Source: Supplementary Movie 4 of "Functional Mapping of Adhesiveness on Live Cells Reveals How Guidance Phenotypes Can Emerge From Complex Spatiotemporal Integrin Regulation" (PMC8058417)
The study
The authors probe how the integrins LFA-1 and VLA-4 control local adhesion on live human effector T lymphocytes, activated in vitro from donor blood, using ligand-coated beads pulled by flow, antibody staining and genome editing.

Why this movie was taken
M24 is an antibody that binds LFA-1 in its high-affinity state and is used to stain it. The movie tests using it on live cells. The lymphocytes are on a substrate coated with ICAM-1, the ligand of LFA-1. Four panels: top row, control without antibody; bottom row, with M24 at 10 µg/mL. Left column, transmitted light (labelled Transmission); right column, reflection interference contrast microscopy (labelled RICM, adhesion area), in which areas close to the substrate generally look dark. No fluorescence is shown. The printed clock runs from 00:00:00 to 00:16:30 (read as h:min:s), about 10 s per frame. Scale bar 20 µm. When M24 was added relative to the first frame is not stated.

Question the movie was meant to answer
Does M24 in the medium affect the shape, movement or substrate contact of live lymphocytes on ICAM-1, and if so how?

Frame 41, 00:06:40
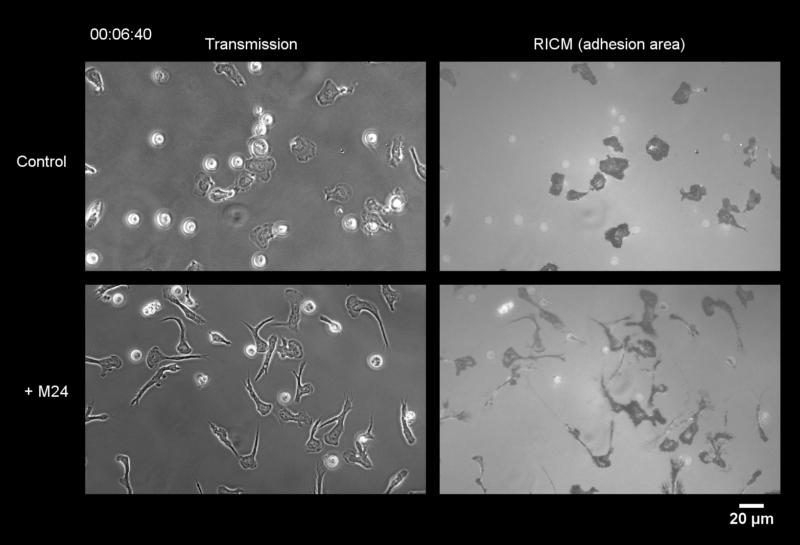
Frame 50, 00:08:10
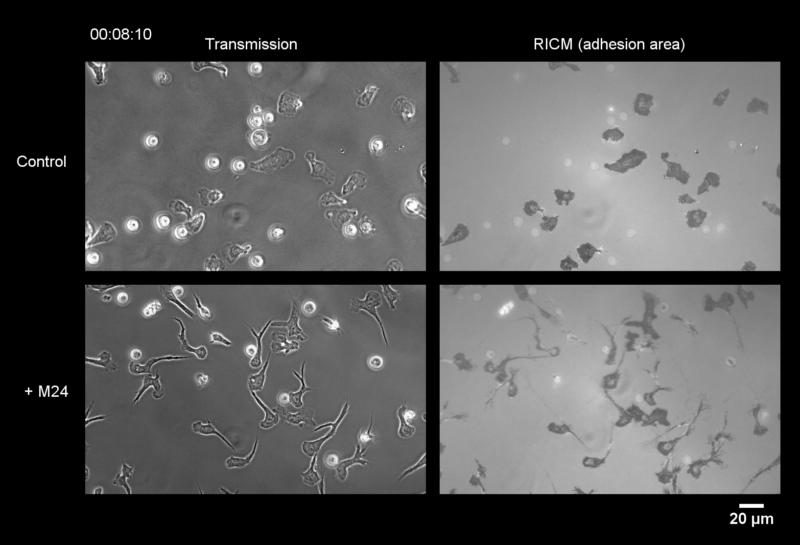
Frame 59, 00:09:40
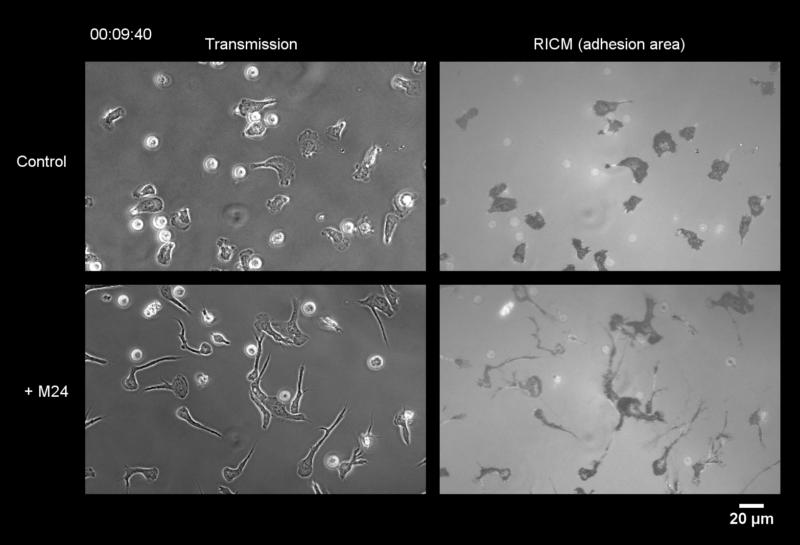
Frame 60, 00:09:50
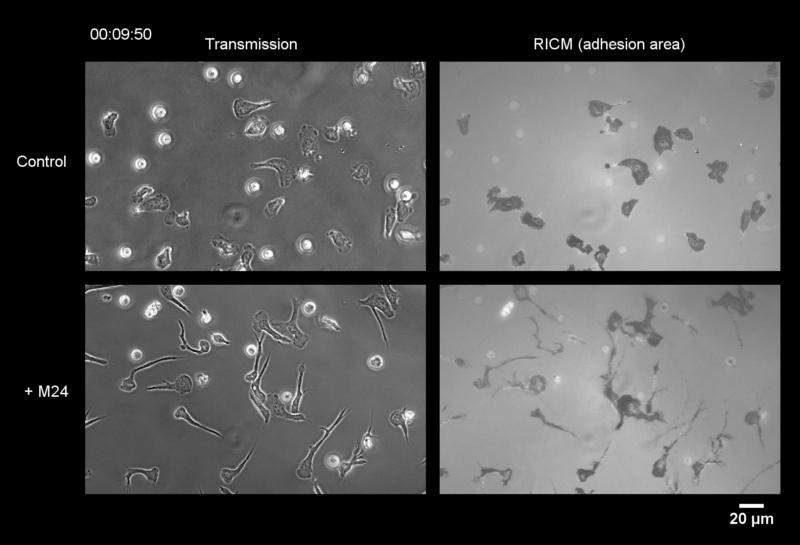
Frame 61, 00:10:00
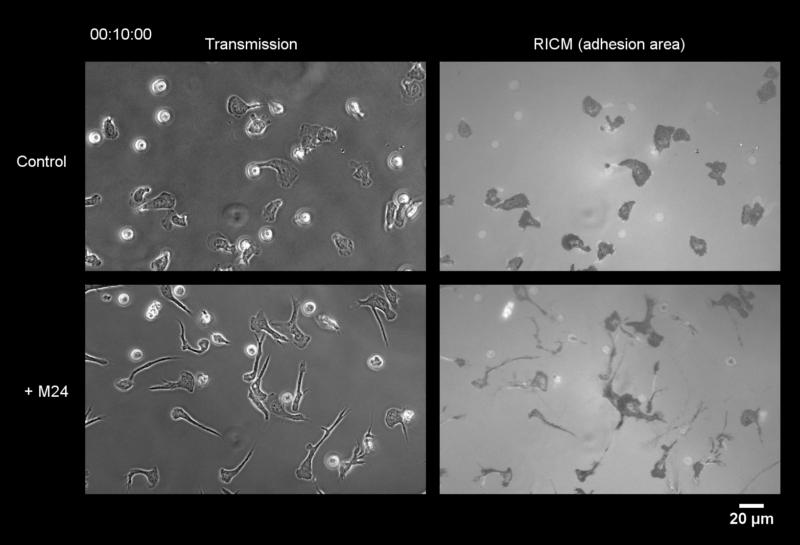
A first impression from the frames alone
A held rear becomes the new front: polarity reverses along the same axis at the anchored end. Seen: the slender cell raises a bulge over a small new dark contact near the far end of its own tail by 06:40, opens it into a front and turns its old front into a tail. The V cell does the same by 16:00. At the upper left a rounded end also appears along the line of a long-lasting tail after about 14:30, though overlapping cells make identity unsure. Established: a uropod is normally a specialised, protrusion-poor pole. Inference: persistent high-affinity LFA-1 contact may signal for local actin assembly, or reversal may be the only way out for a tethered cell.

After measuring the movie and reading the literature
Some stretched T cells swap front and tail
With the M24 antibody, 4 of roughly 20 stretched T cells in one field pulled back along their own tail and opened a new front near the old tail end, but one untreated cell did something similar, so it is not shown that the antibody causes the swap.

The test that matters most came out negative: flips are not shown to be commoner with M24. I counted 4 to 6 M24 flips against 1 control flip over 234 and 155 tracked cell-minutes, which is no significant difference, and Video 3 gave no repeat among few cells. No actin, Rac, uropod or force signal exists to test a mechanism.

What is seen is real. A migrating T cell normally has a spread front and a lifted, non-protruding rear. In 4 of roughly 20 elongated M24 cells (eye count) a new contact opens near the tail end and the old front becomes a narrow tail. In the slender cell the front meets a neighbour at frames 35-38, the cell body runs back along the tail, and tail contact width grows from about 2 to 16 µm by frame 44, at any of three cut-offs. In the V cell the front narrows first, with nothing touching it, and the tail end opens at 96-98. A forked cell flips at 58-65. A rod-shaped cell marked by an internal dot flips at 42-46 and back at 64-69. Two further V-cell flips are probable but crowded. The upper-left example is a second cell crawling onto the tail.

Several measurements go against the first reader's wording. The rear is not held still: the slender cell's visible tail slid about 34 µm in three minutes before the flip. The two cleanly measured tail tips were pale in RICM, not strongly dark, just before they became fronts. At least four new fronts arose elsewhere: a side, a shaft, an elbow and a site near an old front. One control cell, stretched between a round cell and a collision, swapped ends at frames 24-32.

The best-supported reading, inferred rather than shown, is that a stretched cell with a poorly released rear stays two-ended; when its front stalls, often on meeting another cell, the other end can protrude. Collision alone is a serious rival, since it preceded the first clear flip in three of the four M24 cells and the one control flip. Local signalling from strong LFA-1 contact is possible but not favoured.

The source paper reports impaired uropod detachment and arrest; the passages, legend, supplement and Figures 8 and 9 show no flip. The nearest opened paper shows attached, elongated T-cell rears after calpain inhibition. What is left as new is small: some such cells turn the tail end into a front. Deciding test: count flips per elongated cell, with and without M24, in sparse cells, separating collided from free ones.

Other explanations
1. Collision-induced repolarisation, M24 only giving the long shape. FOR: the slender front met the other V arm (35-38), the forked cell was wedged against neighbours (54-58), the rod front was in a crowd (37-40), and the control flip followed a front collision (23-25). So 3 of 4 M24 cells' first clear flips and 1 of 1 control flip follow contact. AGAINST: the V cell's front at 94-98 is free. About 25% as the whole cause; a likely common trigger.
2. Persistent high-affinity LFA-1 contact signals for actin at the rear. FOR: M24-bright tails in Video 3. AGAINST: pale tips before the flip in the two cleanly measured cells, contact starting inside the tip in the slender cell, and at least 4 fronts elsewhere. Untested without a reporter. About 15%.
3. Two cells mistaken for one: true for the upper-left case; possible for the two crowded V-cell flips; excluded by 10-s sequences for the slender, forked and last V flips, and by the dot for the rod. Under 5% for the main claim.
4. Drift, focus or splice artefact: phase and RICM agree, immobile round cells stay put. Under 2%.

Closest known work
Nearest opened: PMC2994845 (keyword passages). Calpain inhibition of human T cells on ICAM-1 gives an attached, elongated trailing edge, loss of uropod and slowing. Same: rear-release defect, shape, slowing. Left as new: the tail end becoming a front in 4 M24 cells, and repeat flips in 1 to 2 of them.
PMC8595366 (opened): neutrophil-like cells in channels reversed by optogenetic stimulation of the rear; reversing cells tend to be slower and weakly polarised; strongly polarised rears are refractory through myosin II. Same: front-rear swap along one axis. Differs: imposed input, no tether.
PMC2808253 (opened): with ROCK inhibition the T-cell uropod often becomes a long attached tail; no flip in the passages read.
PMC4398973 and PMC5988567 (not opened, abstracts): contact inhibition of locomotion in other cell types.
PMC8058417: source, opened.

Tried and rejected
Automated 135-degree turns: control 7 in 155 cell-min (2.7 per cell-h), M24 18 in 234 (4.6 per cell-h). Many are false in both panels (merged objects, ordinary turning), so they are not flip rates. Hand-counted flips over that tracked time: 4-6 in M24 against 1 in control, p = 0.65-0.26. Only if the control flip were discarded would 6 against 0 give p = 0.09. The seventh, probable flip was not included in a test. Flips within one cell are not independent; one unblinded observer; tracked time is RICM-object time and includes merged objects. Control objects are shorter, so fewer had a tail to flip along; rate per elongated cell was not measured. Contaminated by neighbours and not used as evidence: front-third widths of slender, forked and rod cells, early V tail widths, phase tip tracks of forked and rod cells. Upper-left reversal rejected. Video 3 gave no repeat.

